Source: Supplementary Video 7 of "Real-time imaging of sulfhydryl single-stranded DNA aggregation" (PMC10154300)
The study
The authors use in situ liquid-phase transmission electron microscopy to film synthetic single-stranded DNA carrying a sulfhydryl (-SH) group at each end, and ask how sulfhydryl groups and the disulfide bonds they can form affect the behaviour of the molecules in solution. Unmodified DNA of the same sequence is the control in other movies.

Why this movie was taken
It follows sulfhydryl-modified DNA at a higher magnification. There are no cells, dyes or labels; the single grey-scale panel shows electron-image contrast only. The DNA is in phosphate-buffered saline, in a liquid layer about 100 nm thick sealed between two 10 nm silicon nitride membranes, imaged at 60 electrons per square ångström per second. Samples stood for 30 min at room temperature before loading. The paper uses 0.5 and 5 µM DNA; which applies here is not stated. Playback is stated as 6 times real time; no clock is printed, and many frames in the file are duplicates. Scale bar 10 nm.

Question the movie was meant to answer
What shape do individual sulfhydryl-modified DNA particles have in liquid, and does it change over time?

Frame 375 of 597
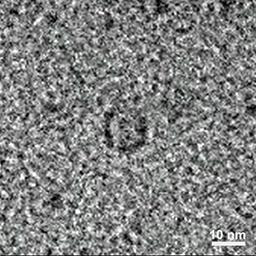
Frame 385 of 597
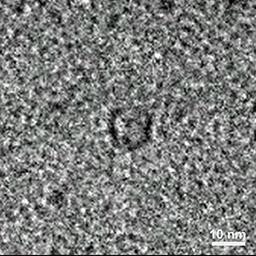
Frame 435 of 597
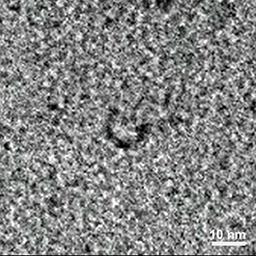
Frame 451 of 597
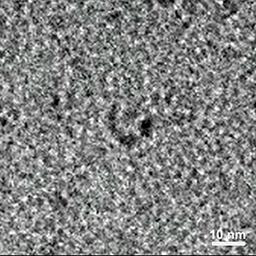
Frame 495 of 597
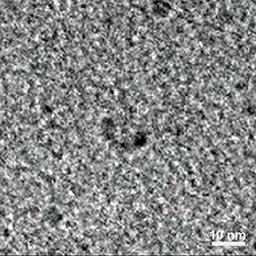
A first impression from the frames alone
The ring opens at one site and is consumed from its two ends at a roughly even pace. Frames: the gap at the far end widens from about 25-30 degrees near 375 to about 95 (435), 105 (451), 135 (495) and about half the circle by 575. Width stays near 13 nm until late. By the end the total contrast is less than half that of the closed ring, and what remains is no denser. Inference: random beam loss should thin the whole ring. Retreat from two tips at a near-constant rate instead suggests loss or detachment only at free ends, like peeling from the membrane or end-wise release of linked strands after one break. A filled coil that only refolds should keep its contrast. Beam damage, lifting out of focus and true release remain open, and disulfides are not visible.

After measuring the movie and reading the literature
A nanoscale DNA ring shortens from its gap
In this electron-microscope movie one ring-shaped particle, labelled as DNA, has a gap that widens from both edges until about half the ring is left, while the remaining arc stays nearly as dark until the last moments; damage by the electron beam is the likeliest cause, but this was not tested.

The first reader said that a DNA ring opens at one place and is eaten back from its two ends at an even pace. What cannot be tested comes first: the files hold no dose series, scavenger, refocus, tilt or control ring, so the cause is inferred, and everything rests on one ring.

In that one ring the gap does widen from both sides. Unwrapped around its centre, it grows from about 27 degrees near frame 390 to 90 (439), 138 (501-511) and about 180 (561-581), each edge moving about 0.44 degrees per frame. Width stays at 12-13 nm while height falls from 12 to 7.6 nm. Contrast falls by 37% while the arc shortens by about 44%, and by 49% counted from the first clear ring. The surviving arc keeps most of its darkness until about frame 561. Synthetic rings in the movie's own noise show that this is what truncation, not uniform fading or tilt, would give.

Several results cut against the tidy story. The top sector was faint from the start, and the measured gap was 81-105 degrees at 327-368 before it shrank to 27 and then widened, so no single opening is seen. About 40% of the contrast loss came before the widening. The arc thins in the last windows. The right end slows, the left end fits a step as well as a line, and total contrast fits a line and an exponential alike. One reference spot vanishes and another weakens. Missing contrast could also be a loosened arm blurred by motion.

The dose reaches thousands of electrons per square angstrom, and polymer vesicles under the beam lose most of their mass at far lower doses, at least in vapour (PMC11681318). Radiolytic loss or detachment at an already weak edge is the plainest account, at about 60%. The authors, answering reviewers, called this sequence rotational diffusion; rotation of a closed ring should keep its total contrast, though a rolling incomplete shell remains possible. Nothing bears on disulfide bonds, and the DNA identity rests on the sample label.

The paper prints the sequence as five stills in Fig. 5c without measuring it. No opening was seen in 0 of 5 other movies, which are at lower magnification and were not measured for ring ends. What is left as new is one measurement on one particle, probably a local form of known beam damage.

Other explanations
1. Peeling of freed segments, the swinging arm blurred away (about 20%, inside the family above). Missing contrast need not be missing mass. No loose arm is seen; untestable here.
2. Rotation or tilt, the authors' 'rotational diffusion' (about 12%). For: width constant while height falls. Against: a tilted closed ring keeps total contrast (synthetic 343 to 347; that synthetic ring was fainter than the real one), but real contrast falls; depth of field at 200 kV is several hundred nm for 1 nm detail (established optics), so 12 nm of tilt cannot hide an arc. A rolling incomplete bowl is not excluded.
3. Defocus, general fading or display scaling (about 8%). Against: left reference spot steady (-1.67 to -1.63), lower-left nearly so (-1.45 to -1.37). For: top spot falls -1.59 to -1.15, right spot is lost after about 500, the arc thins at the very end, and processing or focus changed at 253.
4. Refolding into a compact body (about 10%). For: density rise 0.82 to 0.93 and the right-hand blob. Against: total contrast is not kept.
5. A salt, contaminant or other non-DNA particle dissolving, or a nanobubble edge (about 10%). No composition data.
6. Disulfide-specific end-wise release: no evidence; bonds are unresolved and there is no control ring.

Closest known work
Nearest event: PMC10154300 (opened, source), same particle in stills, no loss measured, read as transformation or rotation.
Nearest mechanism: PMC11681318 (opened at selected passages), polymer stomatocytes under the beam lose area and mass by hydroxyl radicals, with slight densification first in vacuum and vapour. Differs: 100-nm-scale vesicles, outside-inward loss in vapour, shell growth in liquid.
PMC10477898 (opened at selected passages): goethite dissolves anisotropically under the beam; a mineral, and at low flux width shrinks more than length.
PMC5843659 and PMC11551736 (search summaries only): corrosion at corners and defects; enzyme digestion of DNA from ends. Looser resemblance.
Left as new: only the measurement that, in one ring, visible loss runs from both edges of one gap.

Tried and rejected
Whole-ring uniform fading: rejected up to about frame 561 by lower-rim density and synthetic rings; not rejected for the last windows, where the arc thins. Pure tilt of a closed ring: rejected by falling total contrast. Sudden loss of one segment: poor for the right end, not excluded for the left. Strictly constant rate: not distinguishable from slowing loss. Single opening near 375: not supported; rim was already weak there and the measured gap shrank before it widened. Comparison with the disc before 253: unusable. Tight-threshold segmentation: unstable areas, replaced by a check. Absolute tip positions: not trusted, since reference spots move independently; ring-centred angles used.

